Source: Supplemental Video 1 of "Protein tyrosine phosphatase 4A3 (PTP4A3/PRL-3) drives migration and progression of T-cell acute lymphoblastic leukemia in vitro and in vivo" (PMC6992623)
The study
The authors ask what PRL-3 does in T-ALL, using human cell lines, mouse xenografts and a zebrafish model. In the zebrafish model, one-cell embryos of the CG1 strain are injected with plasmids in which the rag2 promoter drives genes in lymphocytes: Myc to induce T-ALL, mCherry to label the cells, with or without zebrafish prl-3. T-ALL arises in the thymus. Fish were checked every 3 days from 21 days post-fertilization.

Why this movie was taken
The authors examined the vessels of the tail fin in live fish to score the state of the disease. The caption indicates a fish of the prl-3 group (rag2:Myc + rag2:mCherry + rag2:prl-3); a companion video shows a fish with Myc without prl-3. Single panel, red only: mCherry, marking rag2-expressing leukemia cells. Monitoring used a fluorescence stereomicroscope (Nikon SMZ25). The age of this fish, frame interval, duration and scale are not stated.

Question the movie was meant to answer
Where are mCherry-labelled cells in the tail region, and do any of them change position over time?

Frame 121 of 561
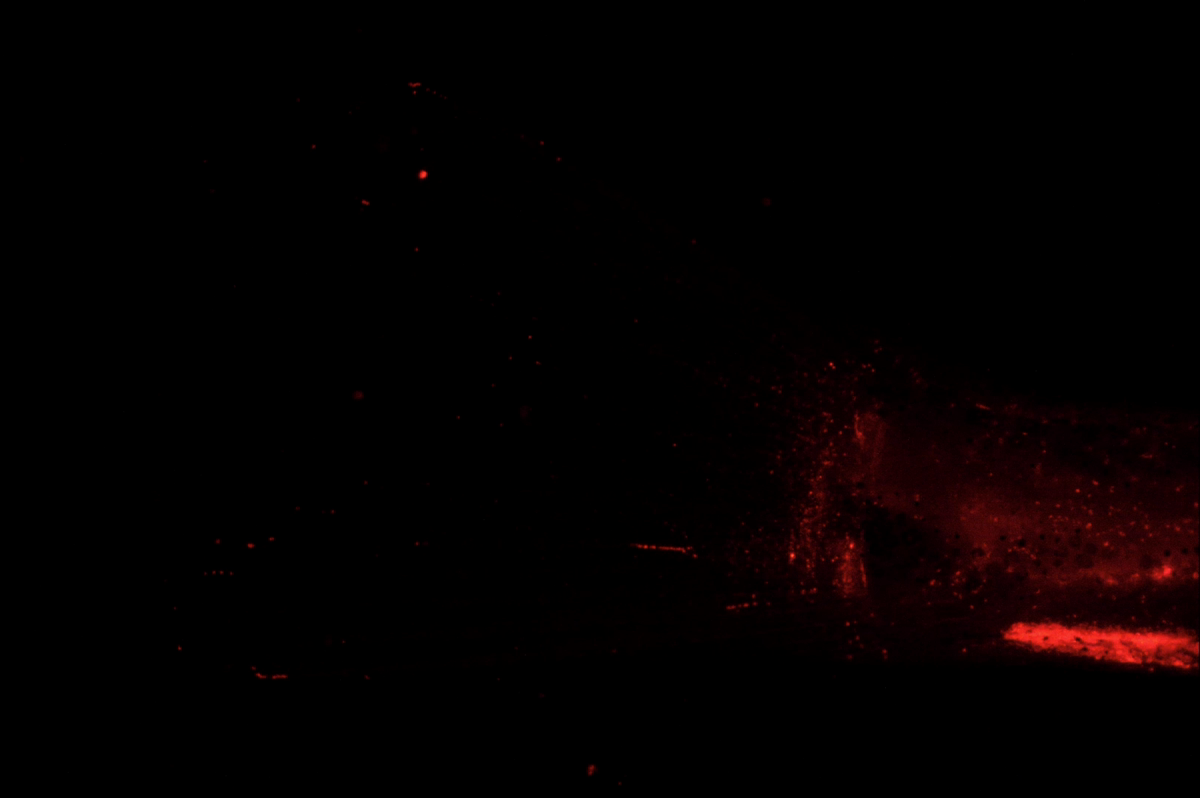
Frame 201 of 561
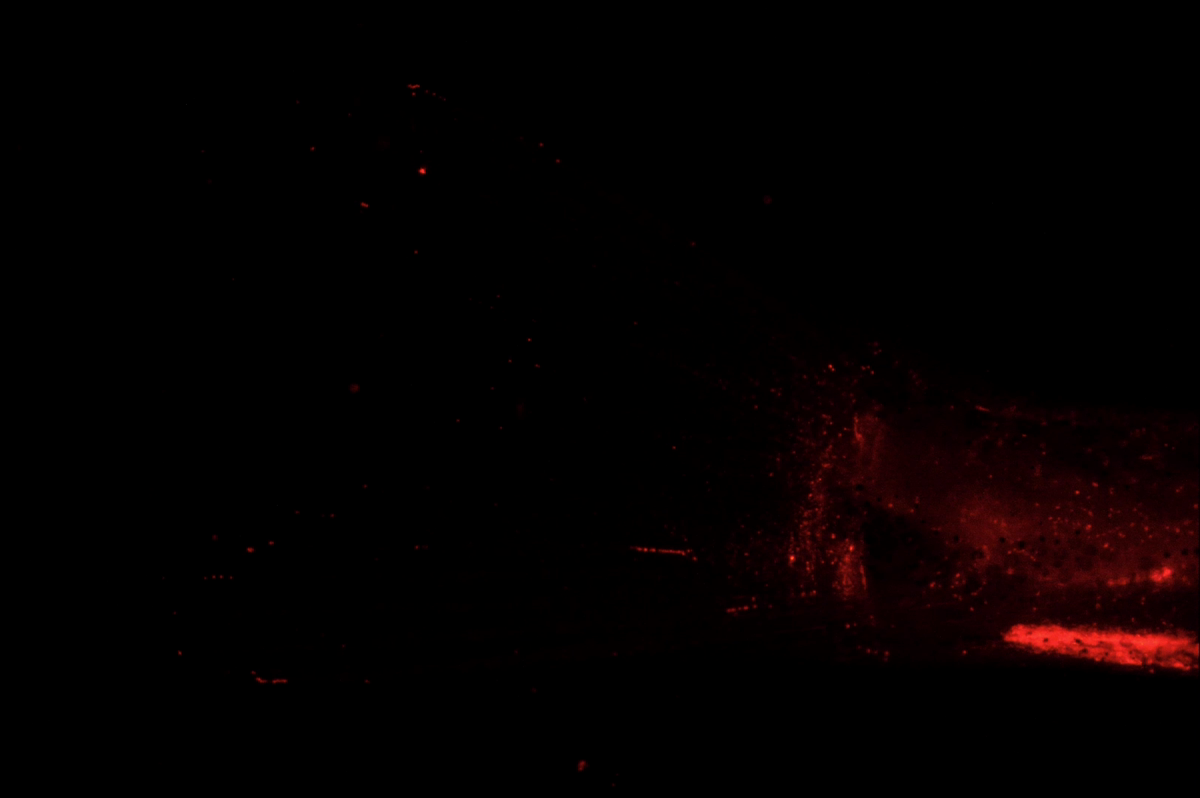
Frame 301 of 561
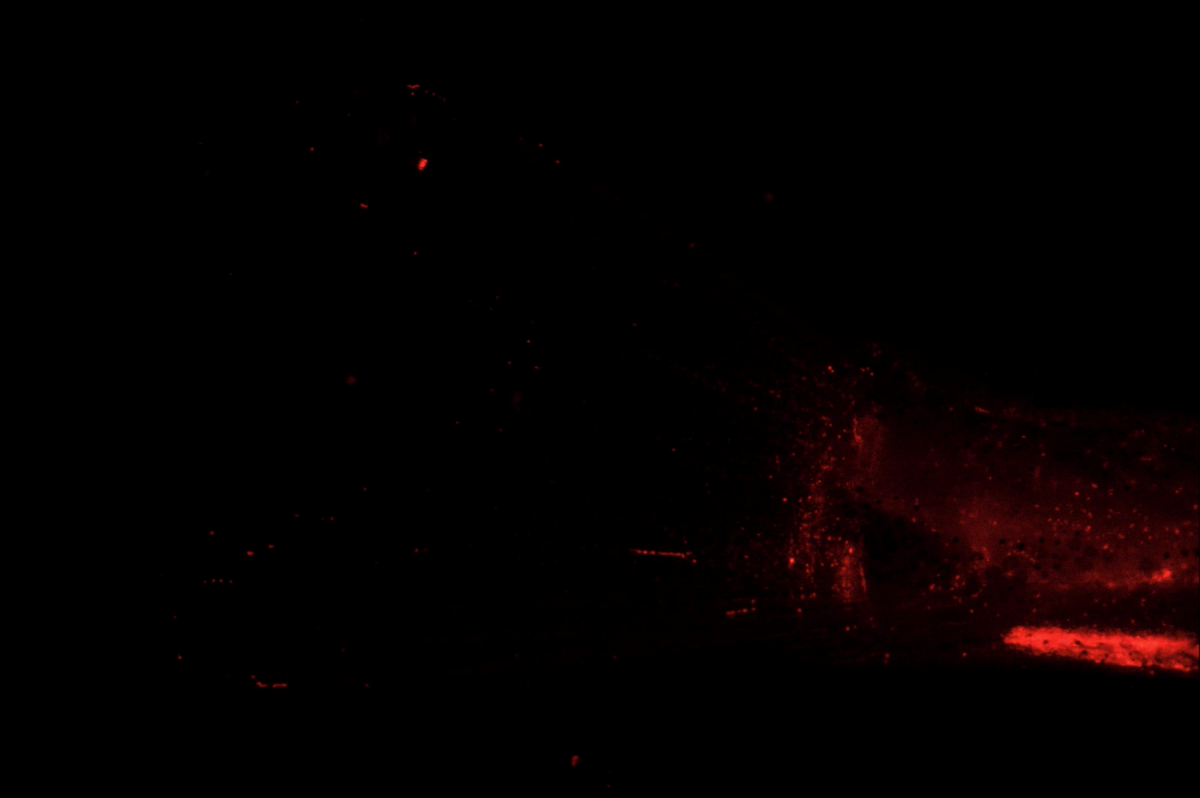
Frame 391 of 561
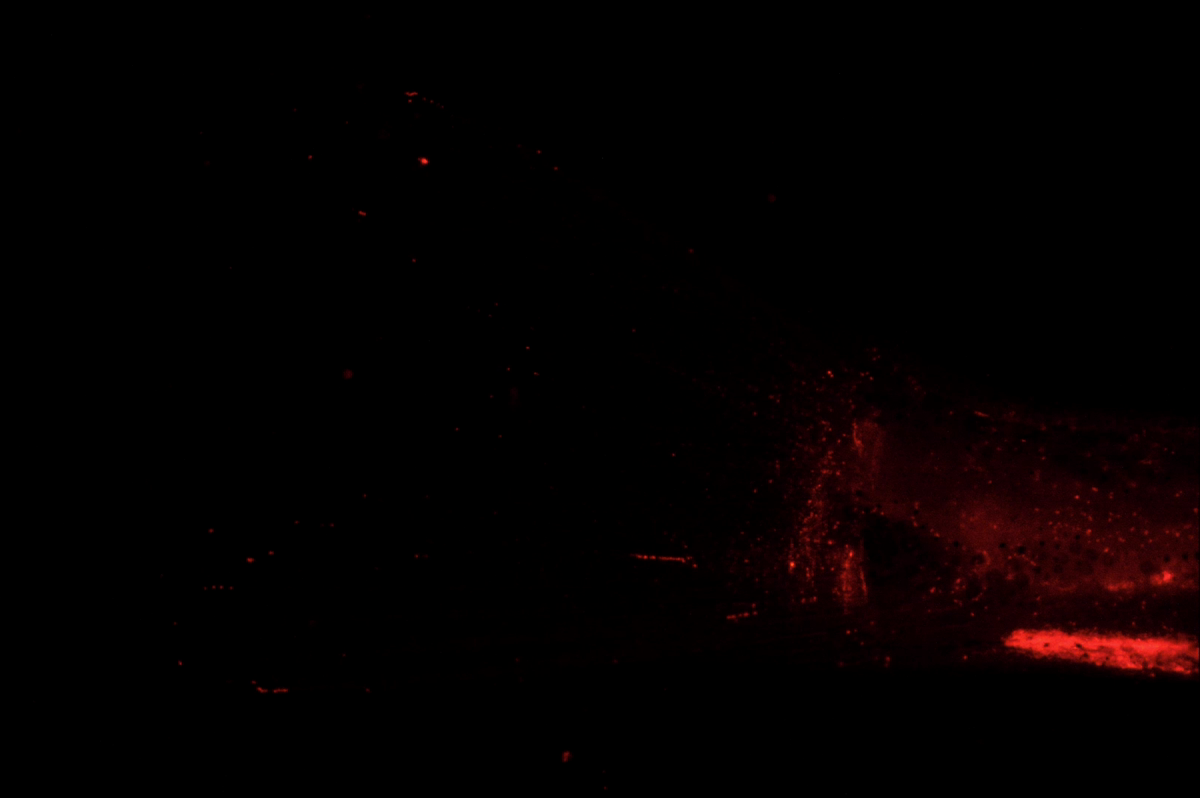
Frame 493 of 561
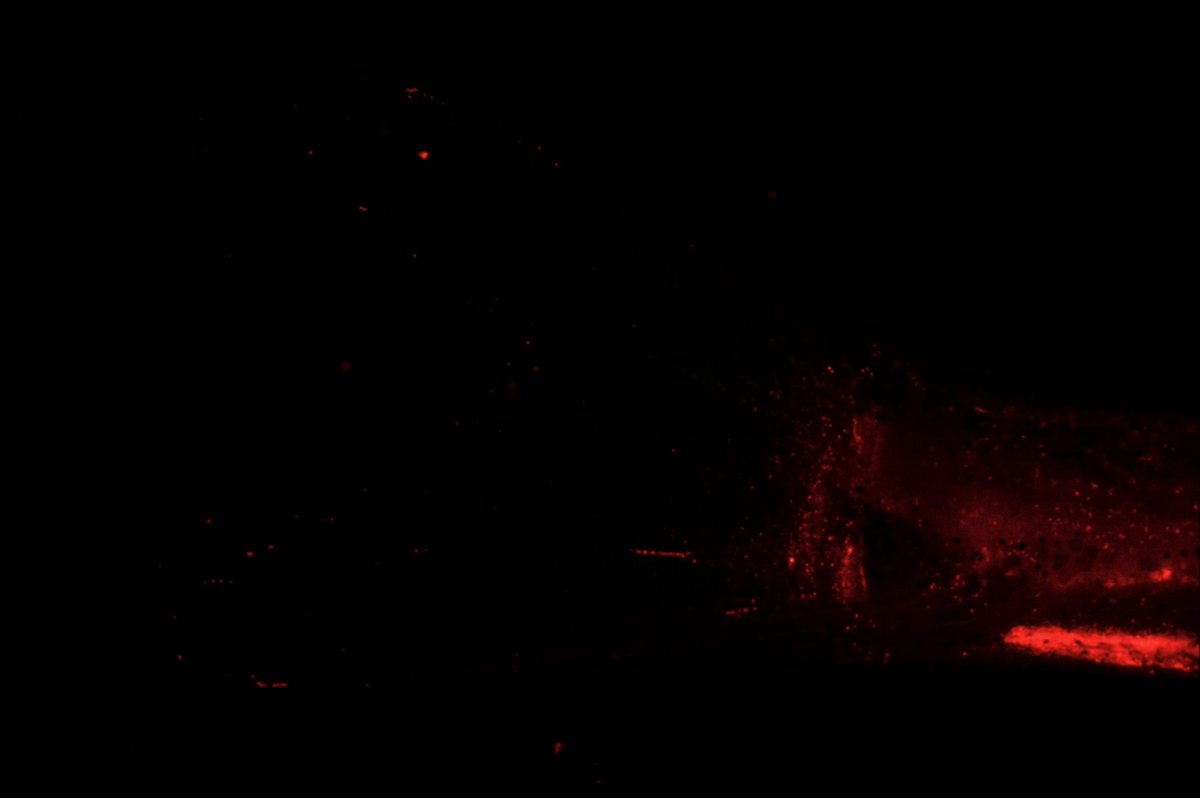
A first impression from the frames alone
Cells climb the arch early but a cluster descends it late: reversed flow or two hidden parallel vessels. The notes record mCherry-positive cells climbing the arch dorsally in several intervals (about 121-281), yet the bright cluster at 501-521 moves ventrally down the same path and stops. A simple collecting vein does not explain both directions. Either an artery and a vein run so close together that they look like one path, or flow in a connecting segment reverses when the pressure balance changes. Low-resistance connecting loops can reverse direction in other vascular beds; that is inference here. The summary does not resolve this.

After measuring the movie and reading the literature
Two overlapping tail vessels, not reversed flow
In one live zebrafish tail, leukemia cells seem to travel both ways along one path, but most likely two vessels with opposite flow overlap in the picture: up and down traffic use separate lanes at the same time, and one bright clump stops where the outgoing vessel branches.

No vessel marker exists in these data, so which vessel is artery and which is vein cannot be tested here; both names are inferences. What can be tested is whether upward and downward traffic use separate lanes, and whether they occur at the same time.

The first reader saw leukemia cells climb an arch at the tail-fin base early, and a bright cluster descend it late. Both movements are real. The file holds about 57 distinct images. After removing sway of up to 9 px, moving cells trace a sharp vessel map. Cells in the arch climb at about 11 px per image and run towards the trunk, as in a collecting vein. The cluster descends from (851,536) to (843,597) by frame 521 and stays there until the end.

The early-late contrast and the shared path do not hold. Near y 557, three hand-picked descending tracks run at x about 848 and two ascending ones at 834-835. A count of all mobile passages gives the same picture with less certainty: of 13 passages that could be linked in one direction only, 11 fit (right lane 6 of 7 down, left lane 5 of 6 up); two oppose it, and most of the other 20 could not be linked. Below y 600 the vessels are resolved, the left one running down and the right loop up. The two lanes coincide in projection at about y 565-600.

The directions also coexist. In images 12-28 both lanes carry significant opposite movement. During and after the cluster's descent one neighbouring cell goes steadily up, y 617 to 598. Against this, the descending lane gives no significant signal in images 0-11 and 29-40, the upper ascending lane none in 41-48, and a simple occupancy test was inconclusive. Brief local reversal is therefore not excluded, but it is not needed.

Parallel arteries and veins are known from zebrafish fin rays, and a tail-base flow study describes this same overlap in another fish. The source paper scores circulation only as present or absent; Figure 3 and the supplementary figures show no direction. The finding is therefore ordinary: most likely two overlapping vessels.

One small point is left. The cluster, a single event, stops where the outgoing vessel forks, with a still spot beyond it. Trunk movement had already slowed from 19-25 to 12 and then 8 px per image, so lodging and general slowing cannot be separated. The companion movie cannot test any of this.

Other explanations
1. One connecting vessel reverses (about 6%). Against: simultaneous opposite traffic and resolved separate vessels below y 600. For: the upper ascending lane has no significant signal in blocks 41-48, and 2 passages oppose the rule, so brief local reversals in either lane are not excluded.
2. Late cluster is a mismatch of cells (about 2%): it is the brightest moving object in the arch, two-lobed, moving 11-18 px/block.
3. Drift or focus artefact (about 2%): sway up to 9 px, residual after local registration within 0.3 px. A static spot near (851,550) flickers in the residual and may add false single detections in the right lane.
4. Linking errors or aliasing: real for single fast links; the slow late steps (0-4.5 px, next-nearest 6-17 px) are much less exposed.
5. Cause of the stop, UNTESTED: lodging at a fork or general slowing. Trunk peak displacement had already dropped from 19-25 to 12 (blocks 41-51) and then 8 px/block (52-56), which speaks against lodging alone.

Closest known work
Nearest opened: PMC11763070, blood-flow tracking at the adult fish tail base; it reports arterial and venous vessels overlapping in the image in convict cichlid, with cells going in different directions mixed. Same: the imaging trap. Differs: species, blood cells rather than leukemia cells.
PMC4275597 (opened): artery flanked by two veins in distal zebrafish fin rays; anatomy only.
PMC12924073 (opened): same anatomy in adult caudal fins; diameters, no flow.
PMC3399386 (opened): imaging zebrafish leukemia; the passages read do not discuss two-way flow.
PMC7603052 (abstract only): leukostasis in human leukemia, a loose resemblance to the stopped cluster.
Left as new: only that leukemia cells mark both vessels here, and one stopped cluster (1 of 1, cause untested).

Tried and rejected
Triple linking against time shuffles: ascending 53 (null95 48), descending 81 (null95 48), with shared detections, so used only to propose tracks. Box-occupancy test inconclusive (p 0.09 both lanes). One-line kymograph mixes both vessels and suggests a late sign change in the mid arch (+11, blocks 41-51), attributed to the cluster in the overlapping stretch. Fin rays and dorsal arm: direction not resolved. Searches for two-way leukemia-cell traffic at the fin base found none (titles and abstracts only).

